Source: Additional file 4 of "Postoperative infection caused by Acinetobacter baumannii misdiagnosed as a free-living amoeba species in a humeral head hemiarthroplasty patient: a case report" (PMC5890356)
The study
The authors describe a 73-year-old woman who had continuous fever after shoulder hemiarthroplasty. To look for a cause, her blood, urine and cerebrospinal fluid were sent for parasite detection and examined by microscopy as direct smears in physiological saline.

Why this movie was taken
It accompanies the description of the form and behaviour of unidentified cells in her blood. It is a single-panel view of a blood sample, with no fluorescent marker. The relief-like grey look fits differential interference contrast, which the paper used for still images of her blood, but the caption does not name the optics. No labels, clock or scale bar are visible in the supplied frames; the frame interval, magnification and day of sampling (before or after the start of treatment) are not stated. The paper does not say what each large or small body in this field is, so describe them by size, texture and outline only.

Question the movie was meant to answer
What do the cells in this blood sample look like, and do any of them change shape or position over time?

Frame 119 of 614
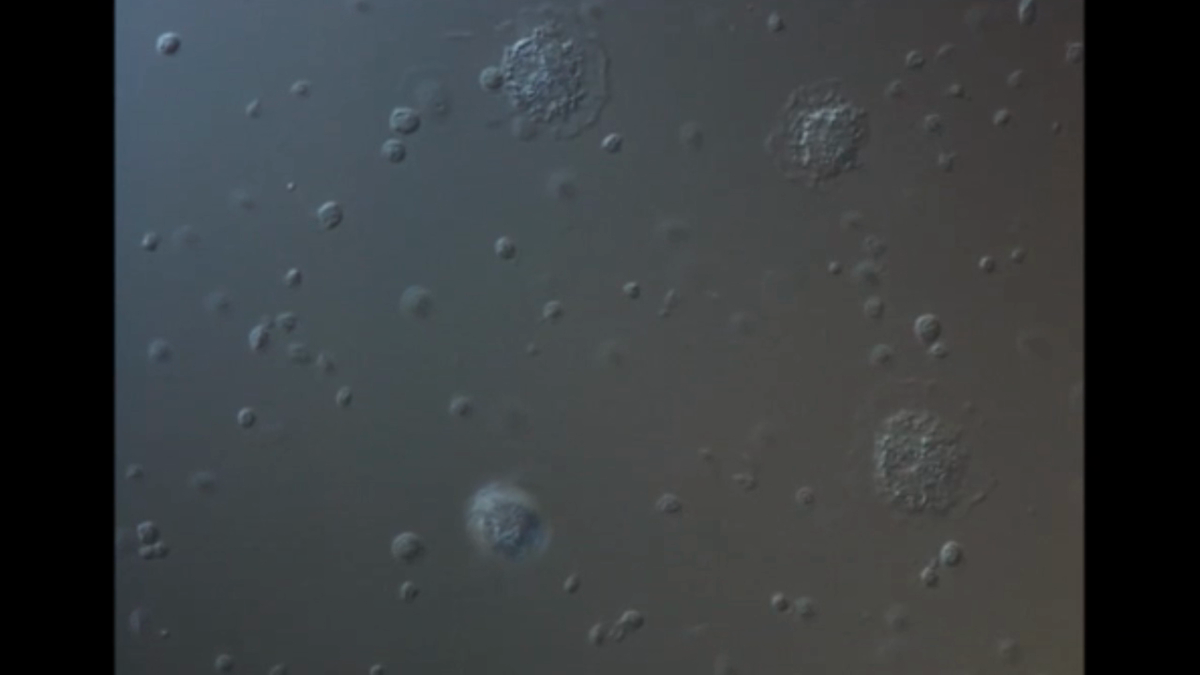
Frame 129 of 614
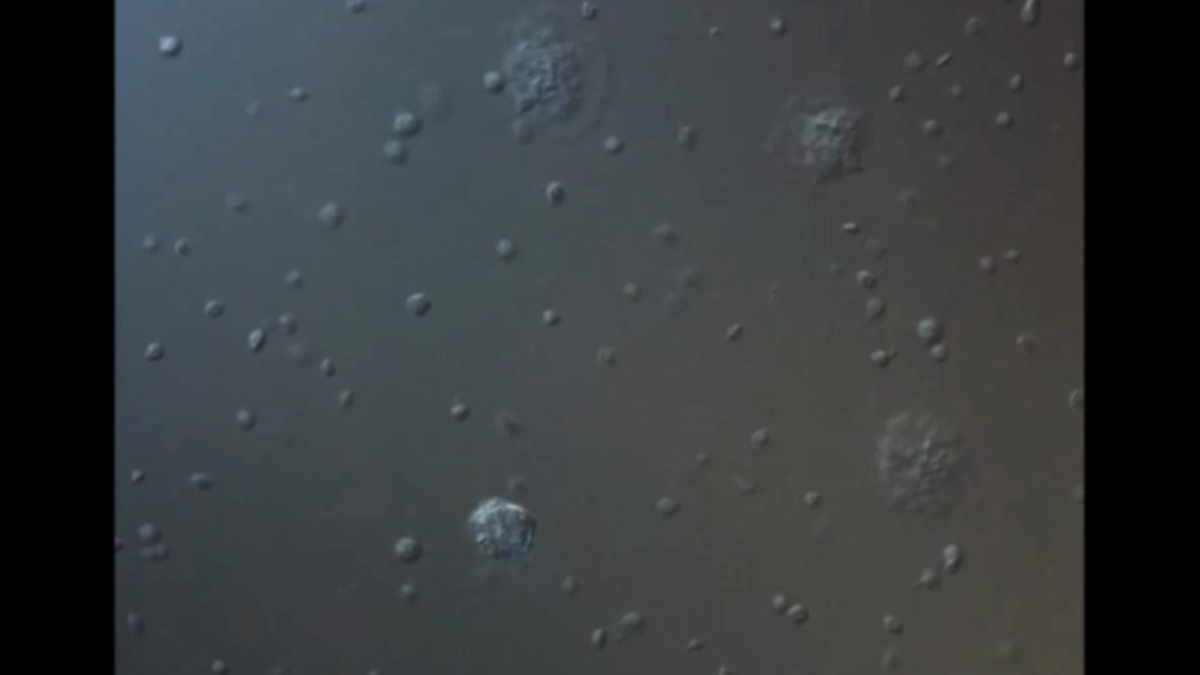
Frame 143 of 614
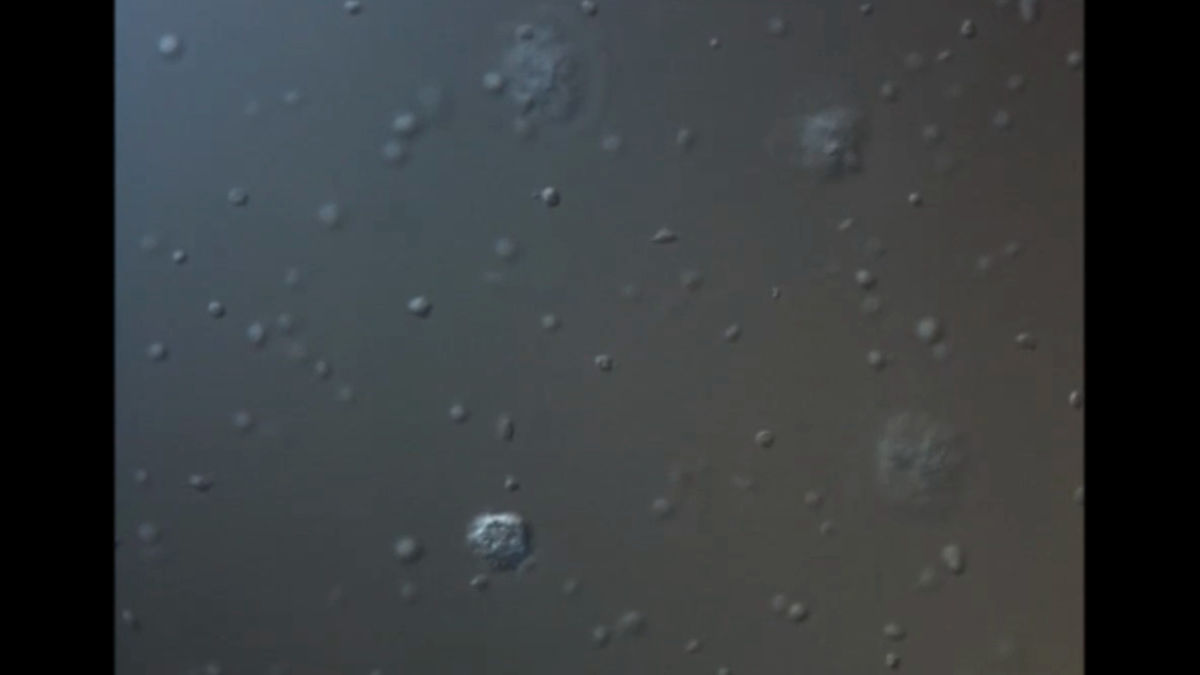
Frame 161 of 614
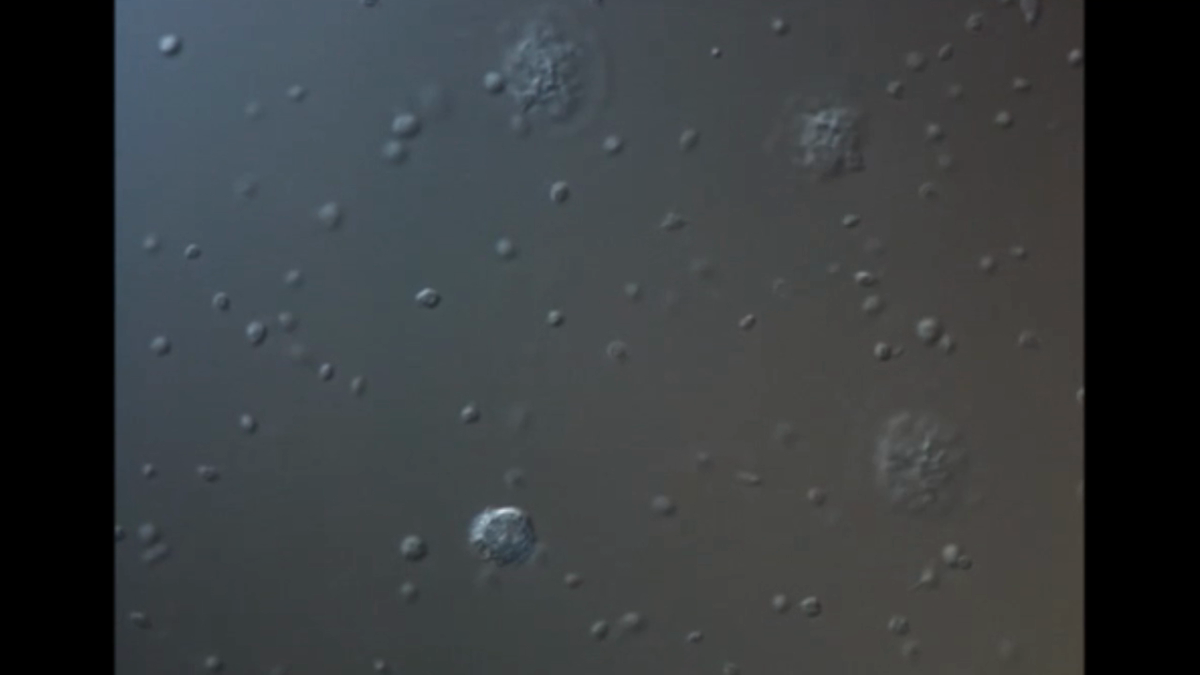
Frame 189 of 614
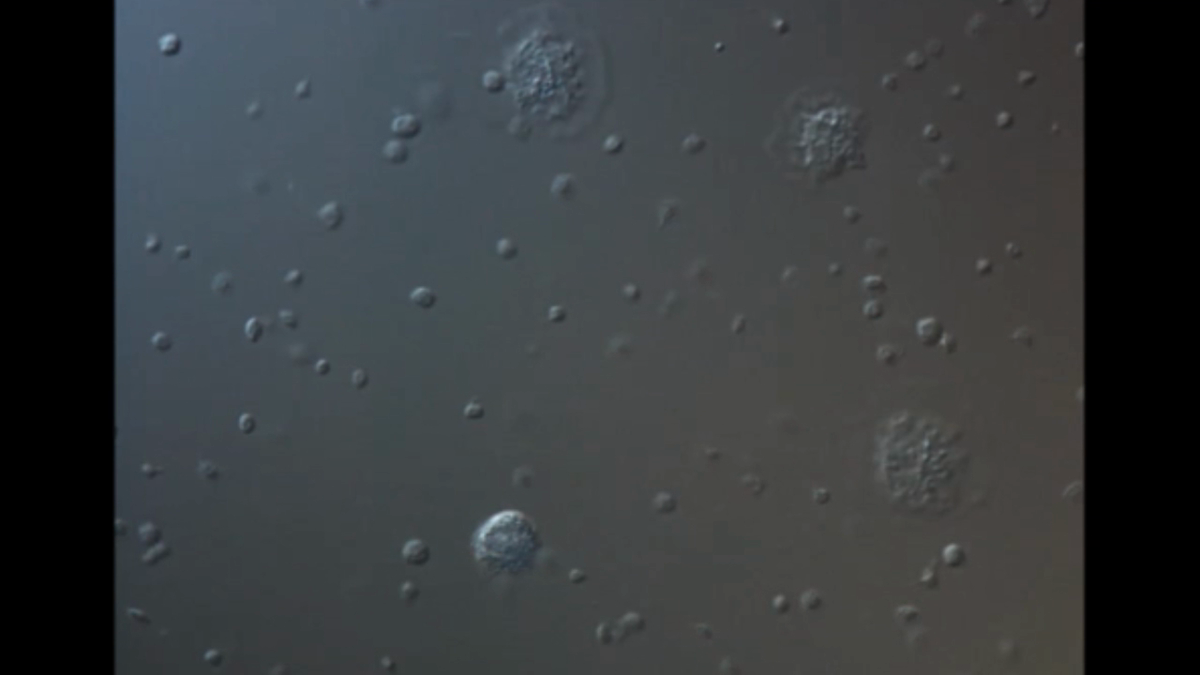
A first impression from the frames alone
The compact cell may come down to the broad bodies' level while it widens. Seen: at 105-123 the broad bodies' granules are sharp while the compact cell is a blurred ball, so they lie at different heights. By about 523-613 the broad bodies' granules and the compact cell's coarse granules are clear together, and the cell is visibly wider, with a more even granular texture. Inference: it may be settling and flattening onto the surface the broad bodies occupy. That would be a partial transition towards their form, with the difference between the two kinds of body being attachment stage rather than cell type. The late focal level is not exactly that of 119, and a tall cell can be sharp at several levels, so this is suggestive only.

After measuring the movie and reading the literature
Round blood cell nears focus, then widens
In one blood-smear video, the only compact round cell comes closer in focus to three flat granular cells and later widens by about a fifth, as a white blood cell might when it starts to flatten, but it does not reach their level or form before the clip ends.

What cannot be settled comes first. The claim that the compact cell comes down onto the broad bodies' surface needs a timed z-stack and a cell marker; neither exists, and there is one compact cell in one movie. The one available test of equal level went against the claim: in the late sweep, when the broad bodies are nearly sharpest, the compact cell still dips and looks hazy.

What is seen is narrower. Early on the compact cell and the three broad bodies lie at different focal levels: it is most blurred near 119 when they are sharpest, and the two are in antiphase (r = -0.71). Because focus is turned by hand, I matched later frames to the early sweeps using only small stationary bodies. At matched planes the compact cell was 1.4-1.7 times sharper later, above every control in 5 of 5 frames. A measure less sensitive to its bright cap agrees at every filter scale in only 2 of 5 frames, clearly at 397 and narrowly at 193. In the late sweep its best focus lies at an intermediate plane. So its offset probably became smaller, without vanishing.

The timing differs from the first report. The change is present by 189, after a 20-pixel jump at 119-145, and a new bright cap appears then, so rolling is a serious rival. Widening comes later: area first falls 6%, then rises 23% between 403-429 and the end, with a one-sided serrated frill. It also rises between frames at similar focal planes, so it is not merely focus. Late frames match planes near 93-101, never 119.

The best reading is a rounded cell, probably a leukocyte, that moves somewhat nearer to the others and begins to spread. Direction, attachment and identity are inference. Different cell types, or sideways ruffling, are not excluded.

The source paper reports slow deformation for this video and suggests that the bodies may be blood cells, but not this sequence. Fig. 3a, left, appears by eye to be the same field. Fig. 3c places discoid forms at day 37 and compact, frilled forms at day 100, whereas both share this field. Attachment stage might contribute to that contrast, but one incomplete change in one cell is thin support.

Flattening with loss of height is well known in neutrophils. This is a modest, partial instance of ordinary behaviour.

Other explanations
1. Rolling or rearrangement: a new bright cap and altered texture make the cell look sharper without moving closer. For: the change coincides with the 119-145 jump; the cap-insensitive ratio beats all controls in only 2 of 5 frames. Against: 397 is clear at all three scales; interior focus maximum. 30%.
2. Focus change alone. For: manual refocusing; late planes are shallower than 119. Against: matched-plane ratios against static controls. 10-15% as the whole account.
3. Widening is one-sided ruffling, blebbing or deterioration, not attachment. For: serrated, one-sided growth. Against: fairly even granular outline by 613. 30%.
4. Two cell types that never converge. For: brightness, texture and size still differ at 613, level not reached. Against: only that the compact cell moves part of the way. 40%.
5. Free-living amoeba. For: authors' first reading of form. Against: no amoeba sequence. 8%.
(These overlap and do not sum to 100%.)

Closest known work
Nearest: PMC10486724 (opened by keyword passages): unstimulated neutrophils on glass are mostly spherical, 9.8 +- 0.74 um across; on activation height falls about 2-fold and diameter rises about 1.7-fold. Same: lower and wider. Differs: identified, fixed cells, added activators, far larger change than our +23% in area.
PMC6471475 (opened by passages): neutrophils go from spherical to flattened within about 100 s. Same: round-to-flat. Differs: identified cells, review.
PMC5890356 (source, opened): slow deformation and discoid forms, no transition.
Left as new: only that this partial change is visible in this case's own video. Searches for leukocytes mistaken for amoebae and comments on the case found no such paper; that is a title and abstract search only.

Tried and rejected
Raw sharpness curves: not proof, focus is changed by hand. Unshifted patch correlation: noisy matches (0.90-0.95), replaced by per-body matching with shifts. First texture mask merged attached small bodies; replaced by opening with a 20-px disc, which is still unreliable at 309-361 (3955 +- 369). Gradual convergence up to 523-613: rejected, change is present by 189. Late frames at the level of 119: rejected. Complete convergence: not supported. A check was a misplaced crop and is not used.

